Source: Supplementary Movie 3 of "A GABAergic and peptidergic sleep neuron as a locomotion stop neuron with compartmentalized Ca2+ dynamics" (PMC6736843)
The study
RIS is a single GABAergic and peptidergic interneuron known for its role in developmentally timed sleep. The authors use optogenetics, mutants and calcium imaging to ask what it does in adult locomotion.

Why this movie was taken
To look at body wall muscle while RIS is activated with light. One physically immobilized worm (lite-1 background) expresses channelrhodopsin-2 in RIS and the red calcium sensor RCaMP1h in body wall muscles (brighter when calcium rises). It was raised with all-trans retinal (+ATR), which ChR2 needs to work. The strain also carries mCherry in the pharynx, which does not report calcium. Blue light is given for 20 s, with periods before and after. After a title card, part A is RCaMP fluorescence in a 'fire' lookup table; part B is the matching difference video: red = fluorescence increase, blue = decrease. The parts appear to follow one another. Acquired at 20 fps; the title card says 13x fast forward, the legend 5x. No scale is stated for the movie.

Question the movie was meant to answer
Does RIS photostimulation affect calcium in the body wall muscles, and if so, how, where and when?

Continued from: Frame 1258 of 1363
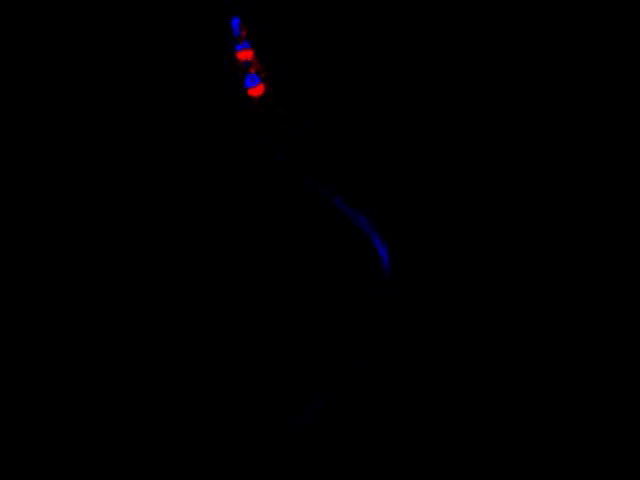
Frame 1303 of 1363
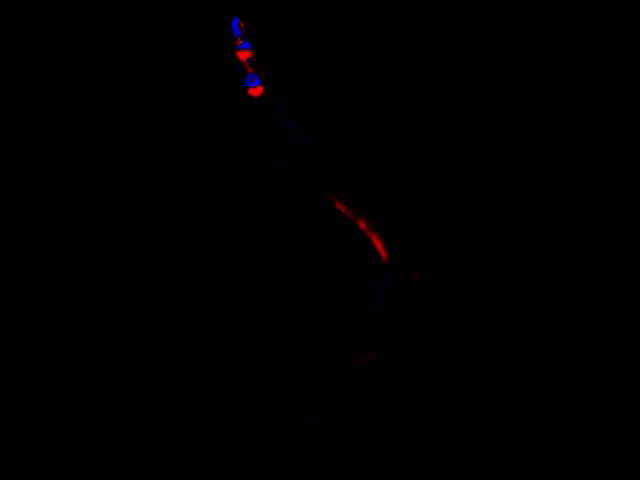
The motor circuit turns the undecided midbody loss into a full handover, then reverses it, so the rhythm keeps running well after RIS release. Midbody loss deepens quickly while calcium rises behind the pharynx and spreads tailward into the intermediate stretch; the muscle past the apex gains slightly later. All three relations then invert. Gain appears faintly along the midbody side, reaching almost to the pharynx, then concentrates strongly at midbody as that headward part fades, and now lingers near the apex. Motor neurons probably pass excitation tailward while alternating sides, as in forward crawling, with the tail again barely involved.

A weak apex-centred loss was therefore only the opening of a swing; under RIS activation the similar loss led nowhere.

The pharyngeal edges flip as the midbody loss ends and flip back while midbody is still gaining, the same phase as last cycle. The coupling is thus regular, with head movement offset from the midbody rhythm rather than coinciding with it.

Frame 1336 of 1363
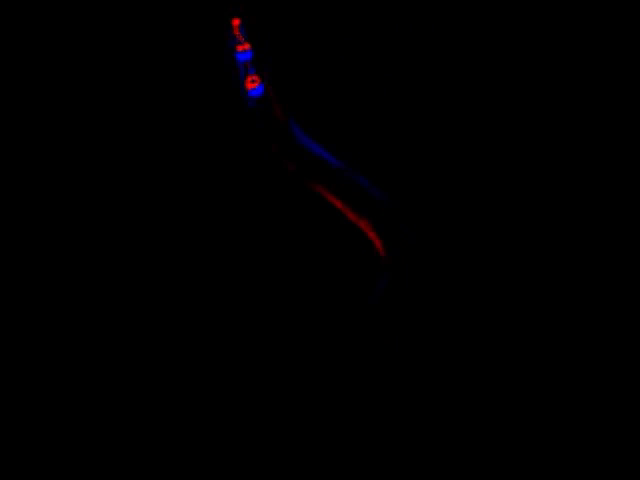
The motor circuit completes one more handover and reverses again, so alternation persists almost to the end of the recording, with no lasting brake from RIS. Midbody gain gives way to a faint loss along the strip, which then deepens sharply. The muscle behind the pharynx gains calcium, the gain spreads tailward through the intermediate stretch, and the muscle past the apex follows. Midbody loss then fades from the headward end, lingering at the apex, before all three relations invert. A thin strip beside the rear of the pharynx now gains faintly while the muscle behind it loses, perhaps the start of the next wave, as seen before the light.

Motor neurons probably pass excitation tailward while alternating sides. This swing is much shorter than the RIS-held pause, which strengthens the reading of a reversible arrest, though in one worm without a no-retinal control.

The pharyngeal edges weaken as midbody loss wanes and flip by the time midbody gains, supporting coupling; here, any lead by the head is small.

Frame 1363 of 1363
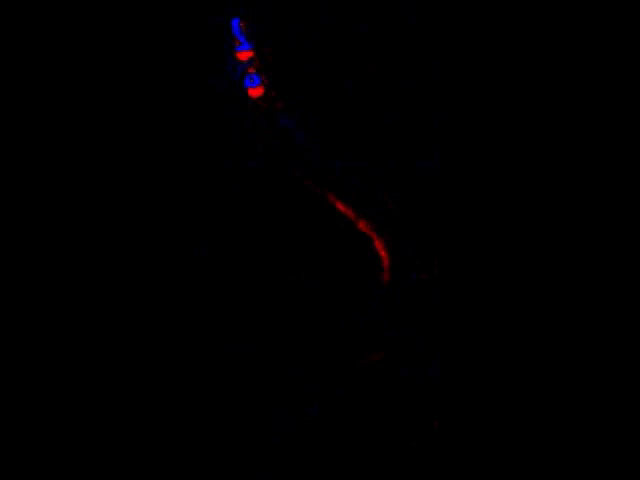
The motor circuit finishes on another midbody excitation phase, so rhythmic output continues to the end of the recording. Inner midbody gains calcium briskly while the anterior-to-intermediate side and the muscle past the apex lose it, then both losses fade. Midbody's gain slows and retreats from its headward end, lingering toward the apex. This again fits motor neurons alternating sides and passing excitation tailward. The thin strip beside the pharynx brightens but dies away without recruiting the muscle behind it, so the next wave I suggested does not emerge before the end.

The pharyngeal edges flip while midbody is still gaining, as in the previous cycles. Head movement therefore keeps a steady offset from midbody, but in a repeating rhythm such an offset cannot show which of the two leads.

Overall, RIS photostimulation halts the alternation of muscle activity and lets retained calcium decline slowly, most evidently behind the pharynx and at the midbody apex. The rhythm resumes within seconds of light-off. One worm without a no-retinal control cannot exclude light effects or identify the transmitter.

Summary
RIS, a single head interneuron, acts on a motor circuit in which cholinergic motor neurons raise calcium in body wall muscle and GABAergic ones relax the opposite side. The immobilized worm was already rhythmic. In the raw recording, inner midbody calcium rose and fell five times before the light (frames 214–364), every 7–13 s, with neighbouring zones alternating. During the 20 s light (labelled 367–415) all swings stopped. Midbody held most of its calcium, while the muscle behind the pharynx and the midbody apex declined by about a third. Cycling returned within seconds of light-off, but anterior calcium regained its former average only after roughly 35 s.

The difference version shows the same trial as change. Handovers between zones and sides recur from 745 to 1039, becoming wave-like by 976–1021. They are absent during the labelled light (1048–1143). Midbody empties strongly from about 1156, and alternation continues to 1363. RIS probably brakes upstream neurons, pausing the rhythm while muscle tone is partly retained.

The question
Yes, in this worm: RIS photostimulation suppresses muscle calcium fluctuations rather than silencing muscle. Where: all active zones stop alternating. Levels fall most behind the pharynx, at the midbody apex and just past it (more than 40% across the light, 364 to 418), while the headward midbody keeps its level. When: swings cease within about 3 s of onset, stay absent for the time of about two cycles, and resume about 3 s after light-off. Blue light roughly triples apparent RCaMP brightness, so surviving swings should have been easier to see; RCaMP is reported not to photoswitch (PMC3586699). Muscle elsewhere dimmed only 10–20%, limiting the share of bleaching. A companion movie agrees: head cholinergic neurons burst repeatedly before RIS light and not during it, although there strong bursts did not return afterwards. mCherry hides head muscle, the tail is barely active, and one worm without a no-retinal control cannot prove that RIS is the cause.

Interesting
1. Muscles alternated, and at times passed excitation tailward, with almost no bending (937–1021, 1222–1336). In other work, motor neurons generate rhythms themselves: A-type cells oscillate in glued worms after ablation of premotor and B-type neurons (PMC5780044), and midbody cholinergic neurons can drive forward rhythms (PMC5780042). I am confident of the pattern, less of its origin. Image motor neurons in immobilized worms while silencing premotor or B-type neurons.

2. The held pattern was handed on after release (1132–1180), but with a new phase: the muscle behind the pharynx rose with midbody before the light and mostly against it afterwards, in both versions. RIS might hold the midbody state while release resets the head relative to it. Confidence is moderate for the shift, low for RIS as its cause, since the pattern was already drifting before the light. Deliver light at different phases, with no-retinal controls, in GABA-release and flp-11 mutants.

3. Small head movements, seen at the pharyngeal edges, were irregular before the light, nearly absent during it and tightly locked to midbody afterwards (1174–1363). Their steady offset cannot show which leads, and mCherry reports only displacement. Remove the pharyngeal marker, add a calcium-independent muscle marker, and image head muscle together with head motor neurons.

